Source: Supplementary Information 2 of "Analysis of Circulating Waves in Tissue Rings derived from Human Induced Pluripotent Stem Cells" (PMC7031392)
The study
The authors culture cardiomyocytes derived from human induced pluripotent stem cells in PDMS wells (8 mm inner diameter) with a central pillar, where the cells aggregate into a ring of tissue within 2 days. They combine recordings of such rings with a mathematical model of electrical activity in a ring of coupled heart cells.

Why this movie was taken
It appears to be one of the experimental recordings of a living ring. The cells carry the genetically encoded calcium indicator GCaMP3 (green, brighter when calcium rises), used to follow activation of the tissue. It is a single view from a fluorescence microscope with a CCD camera; the methods give excitation at 450-490 nm, 8 × 8 pixel binning and 30 frames per second. No clock or scale bar is visible in the frames supplied. The file has no descriptive caption, so the pillar diameter (the paper uses 1, 3 and 5 mm), the day of culture and whether playback is real time are not certain.

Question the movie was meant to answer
Does the calcium signal change around the ring over time, and if so, where and in what pattern?

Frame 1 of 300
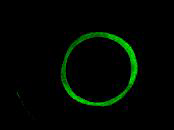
The tissue is a closed loop of human iPSC-derived cardiomyocytes that gathered around a pillar and now form a continuous band with no visible gap. In such tissue, an action potential opens L-type calcium channels. The entering calcium triggers further release from the sarcoplasmic reticulum through ryanodine receptors, and SERCA and the sodium-calcium exchanger then clear it. Gap junctions carry depolarising current to the next cells, so excitation can spread along the band. GCaMP3 reports the resulting cytosolic calcium, with a lag, rather than voltage itself.

A ring matters because a wave started at one site normally splits, and its two fronts collide and die in refractory tissue. A wave travelling only one way can instead re-enter indefinitely, if the tissue ahead recovers before it returns. The recording tests which pattern occurs here.

At this moment GCaMP3 signal is present all round but uneven: a long, strong arc on the thicker flank and a shorter one roughly opposite, separated by weaker stretches. These could be cells at high calcium between recovering ones, perhaps even more than one wave. Thicker tissue or uneven reporter expression would look the same, so one frame cannot establish activity or direction. If the strong arcs move, calcium is the cause; if they stay put, structure is likelier.

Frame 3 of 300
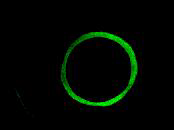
Cardiomyocytes are being recruited in sequence, so at least part of the uneven GCaMP3 signal is travelling activation. The strong arc on the lower-left of the ring has advanced through the bottom into the lower-right tissue, which was weak at the start, while the cells it left behind are fading. The long arc on the thicker flank has meanwhile pushed its leading end across the top, and the upper-left tissue ahead has dimmed further. The band's outline barely changes, so contraction or tissue shift does not explain this.

Both leading edges move counterclockwise. A single recent focus would send fronts in opposite senses, so this pattern favours two waves following one another around the loop. Probably gap-junction current excites recovered cells ahead, while SERCA and sodium-calcium exchange lower calcium behind. Re-entry is plausible but no wave has yet completed a lap. The thick flank stays strong, so tissue thickness or slow calcium decay may also contribute there.

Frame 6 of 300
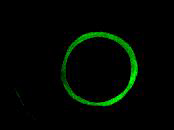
Two waves of excitation are still chasing each other counterclockwise, each recruiting the tissue that the other has left to recover. The lower wave has climbed from the lower-right tissue into the thick right flank, where GCaMP3 signal is now rising. The upper wave has crossed the upper-left tissue and is entering the left side. Behind them, the bottom-left and upper-right cells are fading, consistent with calcium removal after their transients. The thick flank therefore cycles, but its signal drops only by about a third, so much of its brightness is a standing baseline, probably from more tissue or reporter.

The left side, just ahead of the upper front, has dropped to the ring's lowest signal. On the right flank the signal was still falling, without a plateau, when the lower front arrived, so cells there probably re-excite before calcium has fully cleared; electrical recovery can precede calcium recovery. The two fronts keep their order without colliding, as paired re-entry would predict, but a full lap is still needed.

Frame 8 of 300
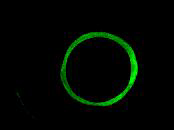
Both waves keep recruiting cells counterclockwise. The lower wave has now swept up the thick right flank, where GCaMP3 signal has risen strongly as far as the upper-right shoulder, while the bottom and lower-right cells behind it are fading. The thick flank dimmed and then brightened again, so it is clearly cycling, even if thickness adds to its signal. Just ahead, the upper-right cells have declined further, probably as SERCA and sodium-calcium exchange clear calcium from the previous wave.

Across the ring, the upper wave has descended the left side: the cells that were dimmest are now near their own peak, and the low point has shifted to the lower left. These cells look faint only because they start from a low baseline. They about double their GCaMP3 signal, whereas the thick flank gains roughly half, so the wave is not failing here; less reporter or shallower tissue probably explains the dimness. The fronts sit roughly half a turn apart, each with a recovering stretch ahead. That spacing suits paired re-entry, though neither has completed a lap.

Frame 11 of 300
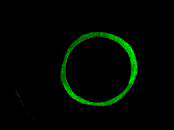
The former upper wave has now recruited the lower-left cells and is entering the bottom of the ring, where GCaMP3 signal climbs strongly. The left side in between is already fading after roughly doubling its signal, a proportional rise at least as large as anywhere in the ring. Conduction and calcium release there look intact; its dimness is a low baseline, probably less reporter or shallower tissue. Thinness in the plane of view is not the whole reason, because the dimmest stretch is about as wide as the brighter tissue at the top.

The other wave has moved from the thick right flank through the upper-right shoulder toward the top. The cells at and just past the top have dropped to a low ahead of it, and the lower-right cells ahead of its partner are fading too, so each wave still has recovering tissue to invade.

The ring now resembles its starting state, with the waves apparently having exchanged places after half a turn each. Each cell would then fire about every 10 frames, roughly 3 per second if playback is real time, and a lap would take about 20. That strengthens paired re-entry, but a completed lap is still needed.

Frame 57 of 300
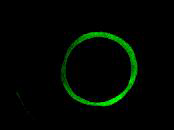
The tissue has settled into sustained rotating activity: two calcium waves still travel counterclockwise about half a turn apart, so neither has died out, reversed or merged. Over the latest cycle, the wave in the lower-right cells passed through the thick right flank to the top while its partner crossed the dim left side and reached the lower right. They exchanged places in about 10 frames, matching the earlier estimate. Each wave has by now completed whole laps without interruption, at about 21 frames per lap.

GCaMP3 returns to nearly the same strength when the second wave reaches the lower-right cells, with no beat-to-beat alternation there. Each stretch probably regains enough sodium-channel availability before the next front, which keeps the spacing stable. Paired re-entry is now the best explanation. A pacemaker with one-way block is less likely but not strictly excluded; the front passes smoothly through even the dim left side. At real-time playback the cells fire about 2.9 times per second. Similar rings without a rotating wave beat at only about 0.2 Hz, and those with two waves at about 3.3 Hz (PMC7070090).

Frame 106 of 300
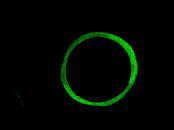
The ring is still in the same regime: two calcium waves run counterclockwise about half a turn apart, with no sign that either has been lost or that another has joined. In the latest cycle one wave passed from the bottom through the thick right flank toward the upper-right shoulder, while its partner crossed from the top down the left side to the bottom. The lower-right cells fired strongly and then dimmed, and the GCaMP3 pattern has nearly returned to where that cycle began. Each cell therefore fires every 10 to 11 frames, with no clear slowing.

The order of activation through the dim left side, upper part first and strong lower-left rise last, shows a front conducting through it rather than a source sending activity out both ways. Paired re-entry fits better, probably sustained because the excitable gap ahead of each front keeps the two waves apart. A fast focus with one-way block elsewhere is not strictly excluded.

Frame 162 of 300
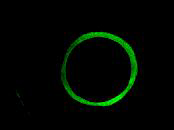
The two-wave rotation has persisted unchanged: two calcium waves still run counterclockwise half a turn apart. Over the latest 10 frames the wave in the lower-right cells climbed the thick flank and reached the top, while its partner descended the weak left side and arrived at the lower right with similar GCaMP3 strength. Neither the period nor the strength suggests fatigue.

The lower-right cells also show the shape of each transient. Their signal falls gradually over about five or six frames, then rises again within two or three as the next front arrives. That fits rapid, synchronised calcium release followed by slower removal by SERCA and sodium-calcium exchange, with GCaMP3 kinetics probably stretching the decay. With so little rest between beats, calcium may never fall fully to diastolic level.

Such constancy fits paired re-entry: while every front conducts and no new source fires, the loop should neither gain nor lose a wave.

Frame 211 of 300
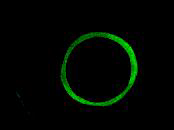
The ring is still in the same two-wave state: neither wave has been lost, reversed or joined by another since the previous note. Over the latest 10 frames, one wave ran from the bottom through the lower-right cells and up the thick right flank, while its partner crossed the top and the dim left side to emerge strongly at the lower left. The GCaMP3 pattern has nearly, but not quite, returned to where this cycle began, so the period remains slightly over 10 frames, with no clear slowing or drop in strength.

For two waves to persist, the distance a front travels during one refractory period must be shorter than half the ring. Slow conduction helps. This ring is the middle size of the paper's three, with inner diameters close to 1:3:5, so its pillar is probably 3 mm. A 21-frame lap at 30 frames per second then means about 1.4 cm/s, with successive fronts about 5 mm apart. In similar rings re-entrant waves run at about 2 cm/s, against about 6 cm/s in rings without them, and conduction exceeds 10 cm/s once two waves are stopped (PMC7070090). That favours incomplete recovery at rapid rates as a cause of slow fronts, although weak gap-junction coupling could add; calcium imaging cannot distinguish these.

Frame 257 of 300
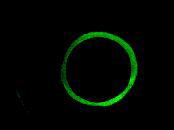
The ring remains locked in paired rotation, with two calcium waves still running counterclockwise half a turn apart. Over the latest 10 frames, one wave climbs from the lower-right cells through the thick flank to the top, while its partner descends the dim left side, crosses the bottom and reactivates those lower-right cells at similar GCaMP3 strength. It falls just short of restoring the starting pattern.

The pattern at the previous note recurs 42 frames later, consistent with four activations of about 10.5 frames each, so a lap takes about 21. The fronts do not travel evenly. Each takes about 3.7 frames to cross a ninth of the ring in the upper part of the thick flank, but only about 1.7 in the lower-right or upper-left tissue, so speed falls by about half and then recovers, in the same place on every lap. Thick tissue ahead of a front may draw off more current than the thinner tissue behind supplies; thin-to-thick transitions slow or block fronts in models of infarcted heart (PMC4533242). Local coupling or cell alignment could also differ. Conduction still never fails there, and no break or collision site appears, which favours re-entry over a focal pacemaker. Probably each front's arrival time is set by the recovery left behind by the other, keeping the rhythm regular.

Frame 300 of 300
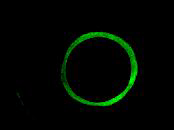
The ring ends in the same paired rotation, with two calcium waves running counterclockwise half a turn apart. In the latest cycle one wave climbs the thick right flank and crosses the upper-right shoulder to the top. Its partner descends the weak left side, recruits the lower-left and bottom cells, and re-excites the lower-right cells and lower flank, just short of where its predecessor began. The pattern of the previous note is matched 42 frames later, so the period remains about 10.5 frames.

At that period each stretch fires roughly 28 times in the recording, with no detected slowing, weakening or beat-to-beat alternation at the sampled times. Probably each front finds enough recovered sodium channels and gap-junction current to keep conducting, even where calcium has not fully cleared.

So the calcium signal does change around the ring, as a stable two-wave rotation best explained by re-entry. How it began, perhaps by one-way block, lies outside this recording; voltage mapping or perturbation would be needed to exclude a focal driver.

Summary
This closed band of human iPSC-derived cardiomyocytes conducts excitation from cell to cell, probably by gap-junction current. In cardiomyocytes, each action potential triggers calcium entry and release, followed by slower clearance through SERCA and sodium-calcium exchange; GCaMP3 reports the calcium part.

At frame 1 two stretches of high calcium lay roughly opposite each other. Through frames 3-11 both advanced counterclockwise, recruiting cells ahead while those behind faded, and exchanged places after about half a lap. Every later cycle, in every frame around the whole ring, repeats this: 28-29 activations per site, 10.5 frames apart, with no missed beat, slowing or alternation. A lap therefore takes about 21 frames. At 30 frames per second this would be 0.35 s per beat (about 2.9 Hz) and 0.7 s per lap. Playback speed is unconfirmed, but similar rings with two waves beat at about 3.3 Hz (PMC7070090). The ring is the middle size of the paper's three, so the pillar is probably 3 mm and mean speed about 1.4 cm/s. Paired re-entry, each wave entering tissue recovered from the other, best explains this.

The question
Yes. Calcium changes around the whole ring as two counterclockwise waves about half a turn apart. The movie answers where and in what pattern clearly: frames 1-11 establish direction, and both waves can be followed without a break to frame 300. In absolute signal, rises are largest along the bottom and lower right. The left side looks weak because its baseline is low; in proportion its rise is among the largest, about a doubling, against about half on the thick right flank.

The mechanism is answered only partly. Activation passes every stretch in order, with no jump or collision site, which favours re-entry; a rapid focus with one-way block is not strictly excluded. The movie starts after rotation is established, so it cannot show its origin. In a published ring model, many short-lived early waves sort into one stable set as coupling grows (PMC7070090).

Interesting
First, two waves share one loop with intervals equal to within a small fraction of a frame. Recovery-dependent conduction could hold their spacing: a front too close to its predecessor would slow. The paper's companion recordings show one wave in a smaller ring and three in a larger one, about one wave per 4-6 mm of circumference, so wave number may be limited by loop length. The pattern is well supported, the mechanism tentative. A timed local stimulus could displace one wave; optical voltage mapping would show whether the spacing returns.

Second, both fronts slow by about half in the upper part of the thick right flank on every lap, then speed up again on the upper left. Thick tissue may load the arriving front, or coupling or cell alignment may differ there. Confidence is high for the slowing, low for its cause. Voltage mapping followed by staining for connexin 43 and cell orientation would separate these.

Third, calcium is still falling, without a plateau, when each new front arrives, and the band moves little at this coarse resolution. Rapid firing may leave calcium above resting level, with weak or sustained tension against the pillar. Confidence is low: indicator kinetics could hide a plateau. A fast calcium dye, force measurement and recording after the waves are stopped would test this.

